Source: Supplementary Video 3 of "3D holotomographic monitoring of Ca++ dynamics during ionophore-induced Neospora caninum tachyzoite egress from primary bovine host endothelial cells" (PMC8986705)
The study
The authors infect primary bovine umbilical vein endothelial cells (BUVEC) with tachyzoites of the apicomplexan parasite Neospora caninum (strain NC-1). They use live 3D holotomographic microscopy, with a fluorescent calcium dye in some recordings, to study how calcium entry affects the intracellular parasites at 24 and 42 h post-infection.

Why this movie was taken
It shows infected cells treated with the calcium ionophore A23187 (15 µM), most likely at 42 h post-infection (not printed in the frames). Single panel, label-free, greyscale: brightness reflects refractive index, not calcium, and no fluorescence is shown. Tachyzoites multiply inside host cells in a parasitophorous vacuole; the groups are called meronts, with parasites arranged in rosettes. Microscope magnification 60×. The methods state one image every 6 s, but the movie's own frame interval, the moment of ionophore addition and the scale are not printed.

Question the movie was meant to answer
Do the intracellular parasites and their meronts change in arrangement, movement or position during ionophore treatment, and if so when and where?

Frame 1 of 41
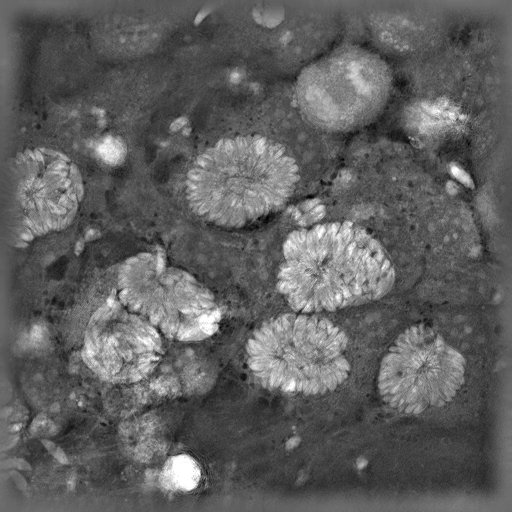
Bovine endothelial cells here carry large, mature *Neospora caninum* meronts. Each meront is the clonal progeny of one or a few invading tachyzoites, dividing inside a parasitophorous vacuole that separates them from host cytoplasm. Dense parasite bodies stand out by refractive index. In most meronts, dozens of slender tachyzoites radiate like petals from a common centre with one end outward, as expected of sisters that stayed connected through repeated division. In related *Toxoplasma*, these links run through basal poles to a residual body, which would put the motile apical ends at the rim; the frame cannot show polarity.

Replicating tachyzoites normally stay fairly still. In apicomplexans, a rise in cytosolic calcium triggers microneme secretion, conoid extrusion and actin-myosin gliding, leading to egress. A23187 carries calcium across membranes, so it tests whether that signal alone can mobilise these parasites, though it also loads the host cell with calcium.

Most rosettes are still ordered and compact within smooth outlines. Order is already weaker in the adjoining pair of meronts, where one has parasites lying in curved, swirling bundles and its neighbour has a parasite projecting from a notch. This may be early activation, natural maturation or the optical section. A few slender, isolated bodies near the field edges are probably single tachyzoites. One still frame cannot show motility, and the ionophore's timing is unknown.

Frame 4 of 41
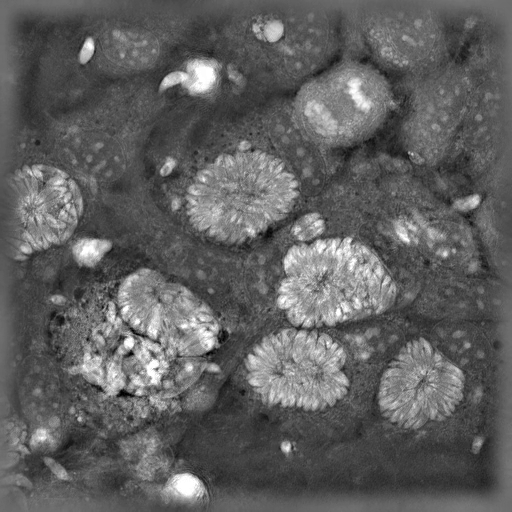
The swirling meront is now breaking up, the first clear sign of parasites mobilising. Its curved bundles loosen step by step, and by this frame its smooth rim is gone and separate, variously oriented bodies lie among dark gaps. Tachyzoites have probably detached from one another and begun gliding, with the vacuole membrane failing. The host cell is changing too: its cytoplasm, granular from the start, coarsens further, and a nucleus beside the meront, indistinct at first, shows an outline from frame 2 that is clear by now. Permeabilisation or calcium injury of the host may therefore contribute; the frames cannot say which came first.

In the adjoining meront, the parasite that projected from the notch crosses toward the opposite side, passing through or over its sisters. This favours active motility over the optical-section explanation I left open earlier. Most of that meront, and the other large rosettes, remain ordered, so the response is not synchronous; maturity or host-cell condition may set the threshold.

The rounded cell beyond the upper rosette, with two separated dense bands, is probably an endothelial cell in anaphase.

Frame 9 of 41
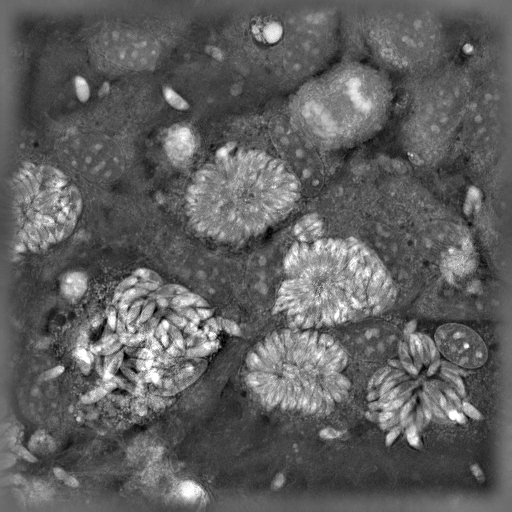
A second meront now mobilises, and it opens from an ordered rosette. In the lower-right meront, tachyzoites first draw out into a tuft at one edge, then within about two frames the whole rosette splays into separate, outward-pointing bodies with dark gaps between them, some beyond the old rim. This fits calcium-triggered motility starting nearly together among sisters, with their outer ends leading, as expected if those are apical.

The neighbouring nucleus, probably of the same host cell, turns small and sharply outlined after the tuft appears but just before full splaying. The host has probably become permeable and lost cytosol, which could itself accelerate egress, so cause and effect remain entangled.

In the earlier pair, the ordered partner has also dissolved into separate tachyzoites, and several lie outside the cluster. The central rosettes hold, apart from one parasite protruding from the uppermost. The left-edge meront keeps a smooth rim, part radial around a centre and part jumbled, so its vacuole is probably intact; a blurred body that slips around the outside of that rim is probably a passing tachyzoite rather than one leaving it.

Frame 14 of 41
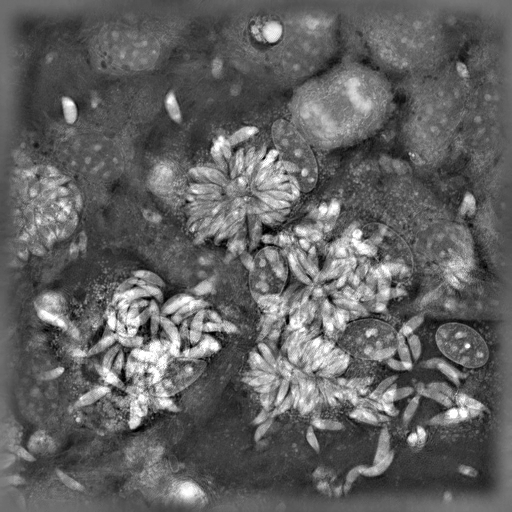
The mobilisation has now spread to all the central rosettes, so the ionophore response looks staggered rather than confined to a few meronts. The lower-right meront empties first: many tachyzoites scatter, some reaching the neighbouring rosette, and crescent-shaped parasites bend and travel through the cleared area below, as expected of active gliding. A few sisters still meet end to end at a small round body in its former centre, probably the residual body. The middle rosette then splits into petals and bursts its outline within about two frames, and the small meront of a few parasites touching it breaks up in the same frames, so large size is not needed to respond. The upper rosette loosens more gradually, and the lower one sheds parasites from its rim. Outer ends part while inner ends still converge, which suggests that outward-facing apical ends lead and the central links mostly fail later.

Several host nuclei beside these meronts become sharply outlined as the rosettes open, so host permeabilisation probably accompanies egress; neither clearly comes first. The presumed anaphase cell shows no such change.

The left-edge meront loses its radial centre and becomes a jumble while its rim stays smooth, so its tachyzoites are probably already moving inside a closed vacuole. Two blurred bodies below that rim are more likely passing parasites than escapees.

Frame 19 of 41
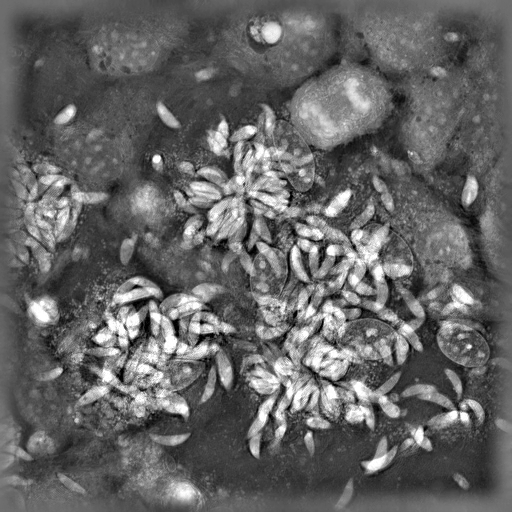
Egress now involves every large meront in view, but the parasites leave by different steps. The middle rosette loses its common centre, and its tachyzoites become separate crescents, some curled into tight C shapes, others crossing the neighbouring host nuclei. That bending suggests active motility rather than passive spilling from a burst vacuole. The upper rosette stays nearly whole at first, then splits into wedges of still-parallel sisters that converge on the centre. The lower rosette similarly breaks into bundles and sends parasites outward.

At lower right, the last sisters let go of the small round body at their former centre, leaving it behind. Several are instead held about a body length farther out, where their ends touch and begin to form a star. That joint is therefore probably not the original central link.

The left-edge meront, the last holdout, loses its smooth rim, and one tachyzoite projects straight out toward the neighbouring cell; its vacuole has very probably opened.

Two isolated tachyzoites near the upper left swing through changing angles while barely travelling, consistent with pivoting on an attached end. Many released parasites likewise remain close to their origin, so rosette breakup outpaces dispersal. The presumed anaphase cell keeps its bands, but its equator narrows by about 5% from its early width, perhaps the start of furrowing.

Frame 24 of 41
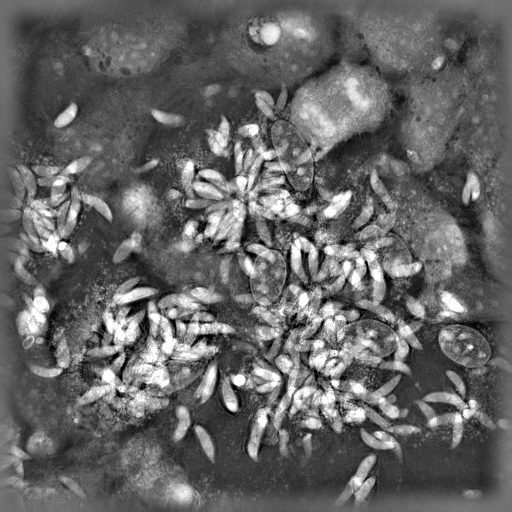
Breakup now reaches the left-edge meront, while the other rosettes come apart piecemeal. The left-edge meront goes from a packed mass to splayed, outward-pointing parasites, confirming that its vacuole no longer confines them, and its leading tachyzoite curves into a crescent beside the neighbouring cell. In the lower rosette, a compact wedge of sisters opens within about one frame into petals still joined at their inner ends. The upper rosette also keeps its centre while shedding parasites toward the presumed anaphase cell, so in these rosettes inner attachments outlast outer order.

Beyond the meronts, dispersal is uneven. Several tachyzoites at lower right bend, swing and travel farther into cleared space, yet the arched parasites of the middle rosette barely shift. The lower-right star gains arms around its touching ends. Because at least one arm has been held there since its inner end came free of the old centre, the ends meeting in the star may not all be basal; adhesive secretions or debris could hold them. Motility is probably intermittent, or some parasites remain tethered or trapped. Host nuclei stay in place with visible outlines, so the wrecked cells retain their nuclear envelopes as parasites leave.

The presumed anaphase cell draws in at its equator, now about 10% narrower than early in the movie, while its width through the two bands hardly changes. This is probably a cleavage furrow, so cell division continues beside the lysed cells.

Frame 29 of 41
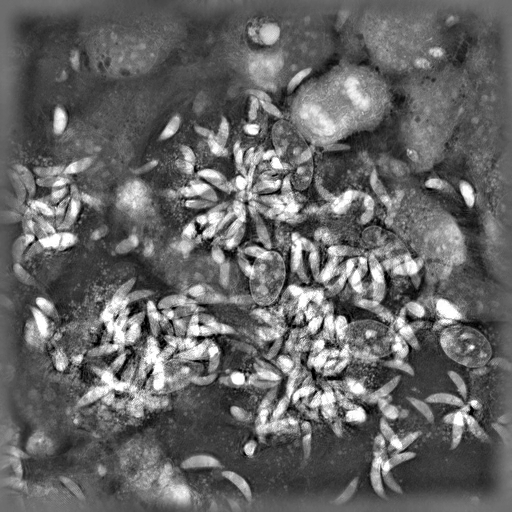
The system has moved from breaking meronts open to uneven dispersal of single tachyzoites. Two crescents below the swirling meront travel away across cleared space, changing orientation as they go. Others slide over or under a host nucleus and leave it within a few frames, while its outline persists. One tachyzoite comes to lie along the presumed anaphase cell, but the frames show contact or overlap, not invasion; that cell's equator keeps narrowing between its two bands, so furrowing goes on despite the contact.

Many sisters still stay together. The upper rosette keeps its common centre. The small star also holds, and a group nearby moves and fans out into a second, loosely joined cluster. Activation therefore does not guarantee separation: residual links or sticky secreted material may hold these parasites. The two upper-left tachyzoites still mainly swing in place. In *Toxoplasma*, prolonged ionophore exposure outside the host makes parasites irreversibly lose the ability to invade, presumably by exhausting invasion factors [PMC3510250], so some parasites here may already be losing productive gliding, though that is a guess.

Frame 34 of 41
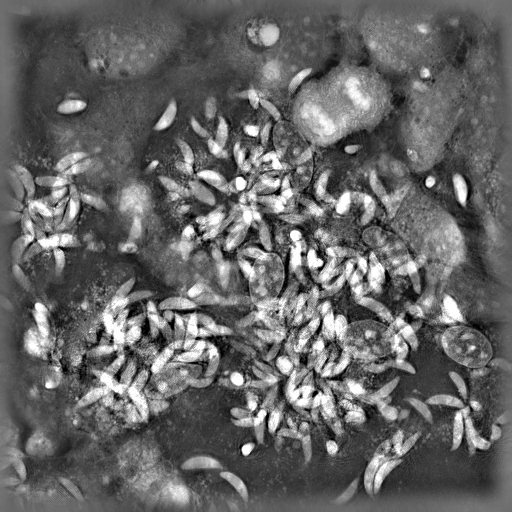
The upper rosette now gives way. Its petals stay joined at first, then the centre breaks up over about two frames, and sisters on its left side slide outward as separate tachyzoites. The shared inner attachment has probably failed there, after the outer ends had long parted. The lower rosette also loosens further: a packed clump beside the host nucleus resolves into separate bodies, and a tuft at its lower edge splays outward, though some sisters still converge on a centre.

Free parasites mostly turn rather than travel. One upper-left tachyzoite swings through roughly a right angle while shifting less than about a body length, as expected of pivoting on one attached end. At lower right, the fanned cluster folds back into a near-parallel bundle, so its fanning was reversible flexing around a joined end, not progressive separation. The star rearranges its arms but stays connected. The two crescents below the swirling meront now barely move, which fits intermittent or waning gliding.

The presumed anaphase cell, now about 16% narrower at its equator than early in the movie, has a shallow waist between its bands, as expected of continuing cytokinesis.

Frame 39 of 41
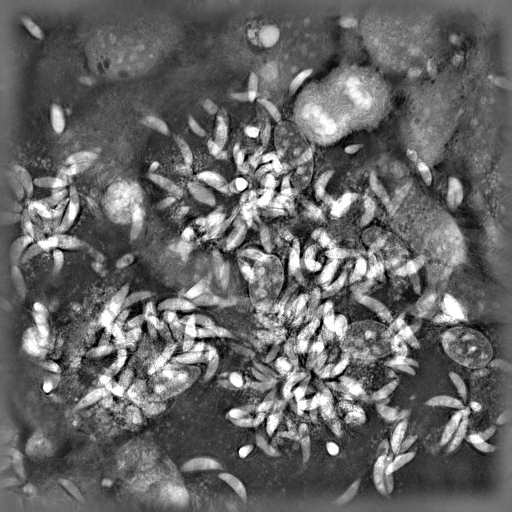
The parasites have largely stopped dispersing, and what continues is mostly local turning, bending and rearrangement; the meronts now change less than half as fast as when the central rosettes opened. The two upper-left tachyzoites again swing through large angles near their starting places. Another tachyzoite appears in the upper-left corner, and one beside the right-hand host cell tips from end-on to lying flat, so some parasites remain mobile or drift free.

In the swirling meront, parasites arching over a host nucleus straighten and shift, exposing more of its outline. The bundle at lower right loosens again into a few diverging bodies, supporting reversible flexing around a joint, and two arms of the star swing together. The lower rosette still has tachyzoites converging on a centre, and the two lower crescents barely move. Waning motility, tethering or entanglement could each explain this incomplete escape.

The round granular body between the left-edge meront and the upper rosette becomes crisper, but it drifted in from beyond the upper rosette early in the movie and has only settled into focus; it is probably a detached, rounded cell or fragment rather than a host cell retracting here.

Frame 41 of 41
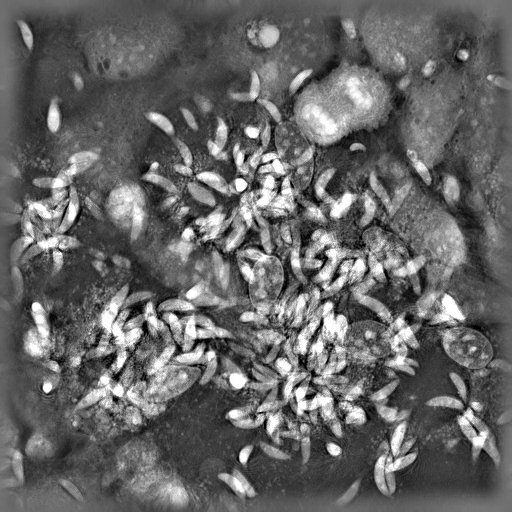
By the end of the movie, egress is widespread but incomplete, and some parasites can still move actively. Of the two lower crescents, motionless for about ten frames, one travels about a body length within a single frame and settles alongside the other, which fits intermittent gliding better than permanent loss of motility.

At lower right, two arms of the star swing around their shared joint and cross a tachyzoite that was turning nearby, so connected parasites can still flex. A tightly curled parasite in the middle rosette is no longer seen as a closed curl, and a bright, rounded body below the lower rosette becomes a crescent, probably a tachyzoite tipping from end-on. Some parasites at the left-edge meront's outer side disappear from view, by movement or by leaving focus.

The lower rosette still converges on a centre, so vacuole opening and motility do not guarantee complete separation. Host nuclei persist. The presumed anaphase cell keeps its two bands, but its equator is now nearly a fifth narrower than early in the movie and indented on both sides, so it is probably in cytokinesis and has not lysed. Without an untreated control here, the ionophore's causal role remains an inference.

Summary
*Neospora* tachyzoites multiply as linked sisters in a vacuole, then become motile and leave. A23187 is used to induce egress of this species [PMC12075863], and should raise calcium in parasite and host alike. At frame 1 most meronts are compact rosettes; at 6 s per image, the pace on the clock of the paper's other recordings, the movie would last about 4 min, but its own interval is not printed. The swirling meront breaks up by frame 4, as a host nucleus beside it becomes outlined. The lower-right rosette splays by frame 9 and the central rosettes open over about frames 10–19. The left-edge meront loses its radial order inside a smooth rim at frames 10–12 and splays by frame 24. Outer ends usually separate first, while inner ends stay joined longer. Freed tachyzoites bend, turn and intermittently travel, and nearby host nuclei become sharply outlined, probably because host cells are permeabilised. Change in the meronts is fastest at frames 10–14 and less than half as fast by frames 35–39, when turning and flexing outweigh travel. At frame 41 many parasites remain near their origin and some are still joined, so vacuole opening, sister separation and dispersal are partly separate steps.

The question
Yes. Arrangement, movement and position all change. Rosettes lose order asynchronously: the lower-left pair between frames 1 and 9, the lower-right rosette at about frame 9, the central rosettes at frames 10–24, and the left-edge meront inside its rim at frames 10–12 and openly at frames 19–24. The upper rosette's centre fails only at about frames 31–34, and the lower one still converges at frame 41. Freed parasites curve, swing and move into surrounding space from about frame 9 onward, although many stay near their meront. The movie answers clearly whether, when in frame order, and where. It answers only partly whether ionophore caused this: there is no untreated control, calcium is not measured, and addition time is unknown. In *Toxoplasma*, more than 95% of vacuoles lyse within 2 min of A23187 [PMC3510250], so the response is as expected. Host damage could also contribute, and focal changes limit tracking of individual parasites.

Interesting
1. The lower-right star persists from about frame 17 to frame 41 while its arms flex, yet its joint lies more than a body length outside the old rosette centre. At frames 17–18 the last sisters let go of a small round body at that centre, probably the residual body, and at least one stays held by what had been its outer end. The joint may be a new adhesion rather than a surviving residual-body link. Confidence in the joint is moderate, in its identity low. Apical and basal markers with an actin reporter could test this.

2. The lower-right host nucleus becomes small and sharply outlined just before its rosette fully splays (frame 9). Parasite lytic proteins, or calcium injury, may permeabilise the host early. In another recording of the same paper, with much smaller meronts and treatment not printed, host nuclei sharpen and cells retract over 20 min while the parasites mostly stay clustered, so the host change can occur without egress. Confidence in permeabilisation is moderate, in its cause low. Propidium iodide timing, a perforin-like-protein mutant and ionophore-treated uninfected cells would help separate these.

3. The presumed anaphase cell, with no visible meront, shows no lysis and goes on dividing: its equator narrows by about 19% between frames 4 and 41, mostly after frame 14, while its width through the two bands falls only 3–4%. Furrowing needs a working contractile ring, so ionophore alone need not rapidly lyse or paralyse a host cell. Confidence in furrowing is high, in the generalisation low, from one cell; chromatin and membrane dyes, with more cells, could test it.

